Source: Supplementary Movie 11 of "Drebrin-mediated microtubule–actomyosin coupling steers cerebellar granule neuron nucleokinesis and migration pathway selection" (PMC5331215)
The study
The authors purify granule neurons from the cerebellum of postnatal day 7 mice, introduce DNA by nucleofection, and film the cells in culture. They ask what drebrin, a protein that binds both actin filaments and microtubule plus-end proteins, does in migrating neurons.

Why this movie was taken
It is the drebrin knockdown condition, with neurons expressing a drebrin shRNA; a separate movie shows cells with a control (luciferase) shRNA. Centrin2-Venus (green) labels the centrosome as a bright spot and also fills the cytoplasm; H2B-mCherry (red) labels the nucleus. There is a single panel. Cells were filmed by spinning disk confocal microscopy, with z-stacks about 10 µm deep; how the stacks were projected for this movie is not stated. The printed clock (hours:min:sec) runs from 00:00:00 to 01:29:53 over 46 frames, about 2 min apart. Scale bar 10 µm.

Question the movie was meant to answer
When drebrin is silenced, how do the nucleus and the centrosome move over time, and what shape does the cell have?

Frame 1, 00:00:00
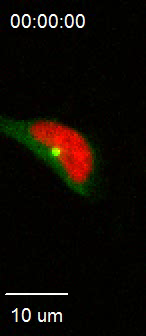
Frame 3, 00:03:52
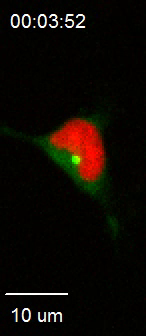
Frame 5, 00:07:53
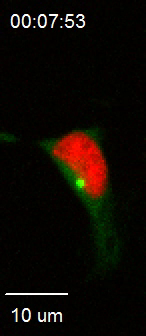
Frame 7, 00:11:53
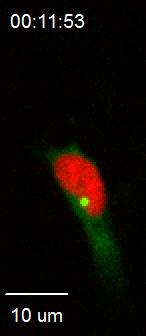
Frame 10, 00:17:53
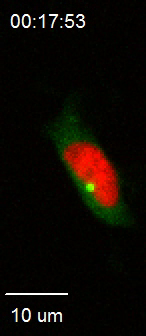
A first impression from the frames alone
Centrosome position along the nucleus drifts slowly and does not flip with the front. Frames: measured along the field's long axis, as a fraction of nuclear length from the pole away from the second cell, the centrosome starts near 0.5, reaches about 0.8 in the first run (frames 5-8), and is still about 0.7 after the soma reverses (frames 10-11). It then stays between about 0.6 and 0.7 through further turns, falls to about 0.5 by frame 24, holds near 0.5 through more turns, and returns to about 0.65 by frame 44. Front and rear therefore exchange several times within one slow excursion. Inference: centrosome placement may be a slow variable only weakly informed by which pole leads. That would be a more specific defect than slow or uncoupled movement. Nuclear bending and tilt affect these estimates.

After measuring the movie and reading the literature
Centrosome drifts slowly but partly follows cytoplasm
In one drebrin-silenced neuron that keeps reversing, the centrosome slides slowly along the side of the nucleus and ignores which way the cell body is moving at that moment, but on average it leans toward the end that holds more cytoplasm, moving that way after 5 of 7 turns, which is too few to be sure turn by turn.

What cannot be tested comes first: there is one knockdown cell, a 2D projection, and no tracked control-shRNA or EB1M cell that reverses. Nothing here shows that drebrin loss causes the centrosome's behaviour.

A migrating granule neuron normally sends its centrosome into the proximal leading process. In the control-shRNA movie it lies beyond the nuclear tip in 59% of frames and always in the front half; this is the positive check of the measure. In the drebrin-silenced cell it never leaves the nuclear flank. That nucleus travels 53 µm for a net 10 µm; the control nucleus makes 34 µm net from 43 µm along the image's long axis.

The reader's trace is right: 0.47, a plateau of 0.6-0.76 that outlasts a reversal, about 0.5 from frame 23, then about 0.6. It is slow, with 14 min memory, and ignores the direction of soma movement. The missed piece is a dip to 0.39 while the upper end held more cytoplasm, followed by a rise to 0.64 when the lower end did.

Whether it is blind to the front depends on the definition. Against cytoplasm asymmetry, r is about 0.5 at 0-4 min lag and survives removal of nuclear length and time. It fails in 3 of 12 mask settings and is borderline in the best-lag test. Turn by turn, the centrosome moved toward the new cytoplasm-rich end within 8 min in 5 of 7 turns, with segment means shifting that way in 6 of 7, and it sat mostly in that half in 4 of 7. That is a bias, not a consistent switch. The reader's refutation is therefore not met, and neither is 'does not follow'. Slow drift explains 42% of the trace; asymmetry adds up to 19 points.

A simple description is that the centrosome sits between nucleus and cytoplasm. In lab coordinates both get similar weight, with surrogate p 0.001 and 0.012, so the relation is not only a shared-origin effect. The EB3M cell agrees in y but not significantly in x, with 4 of 6 turns; Siah2 is weak, 3 of 5. One of two tracked EB1M control cells also carries its centrosome mid-nucleus behind a stable process, so that position is not specific to knockdown.

The paper plots each organelle's randomness separately (Figs 5, 8), shows microtubules retreating toward the soma without drebrin (Fig. 6), and tells reviewers that normal cells reverse and move the centrosome across. What is left is a single-cell detail of a reported phenotype.

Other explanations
1. First reader's reading: a slow variable only weakly informed by the leading pole (about 0.35). For: 14 min memory, no velocity relation, drift 42%, f in the new front's half in 4 of 7 segments, and the turn test not significant. Against: frame-by-frame relation with A and with the cytoplasm centroid. Not shown to be drebrin-specific: 1 of 2 tracked EB1M control cells carries its centrosome mid-nucleus (f 0.37-0.7 in most frames) with a lower-only front in 46 of 46 frames. The other EB1M cell and the control-shRNA cell keep it at the front. The two readings overlap: both allow a slow part and a partial bias.
2. Geometry or projection artefact (about 0.1): f correlates with nuclear length (-0.60) and axis angle (-0.49). Against: partial r 0.56 after length and time. Tilt in z cannot be excluded.
3. Centrosome held by the nuclear dent (about 0.05 as sufficient cause): dent and f correlate, r 0.70 at lag 0, 0.67 with the dent one frame later and 0.48 one frame earlier, so the dent, if anything, trails the centrosome. In Siah2 the relation is negative (-0.37).

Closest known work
Nearest opened: PMC5331215 (source). Same cell and phenotype, randomised centrosome and nuclear motion. Left as new: only the time course of centrosome position relative to nucleus and cytoplasm in one cell.
PMC10695954 (opened at passages): in cortical interneurons the centrosome selects a new leading process, giving polarity reversals. Same: centrosome placement goes with reversal. Differs: cell type, no drebrin, full repolarisation.
PMC4289176 (opened at passages): in CGNs actomyosin moves centrosome/Golgi forward before the soma. It cites Umeshima 2007, nuclear movement independent of centrosome positioning, seen by title only.
PMC3356577 and PMC4422745 (drebrin in migration, opened): no centrosome data found; search terms matched only references or nothing.
PMC9179490 (Dictyostelium, abstract only): centrosome mostly rearward; it need not lead.

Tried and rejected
Soma velocity as driver: r 0.06 at lag 0; the best lag (velocity 16 min after f, r 0.42; p 0.034 raw, 0.104 smoothed) is read as an oscillation alias. Response at every turn: not established, 5 of 7. Shared nuclear origin as the cause of the centroid relation: tested in lab coordinates and rejected for the main cell. Threshold artefact: rejected. Duplicate frames: none. The first control-shRNA track lost the centrosome around frames 7-15 and was redone; its bad correlations are not used. The first EB1M track was lost after frame 6 and redone. My first draft said the EB3M cell followed 'fully': withdrawn, since its move from 1.07 (frame 12) to 0.77 came before the asymmetry turn at frame 22 and only 4 of its 6 turns show movement toward the new front. Many correlations were tried without correction for multiple testing.

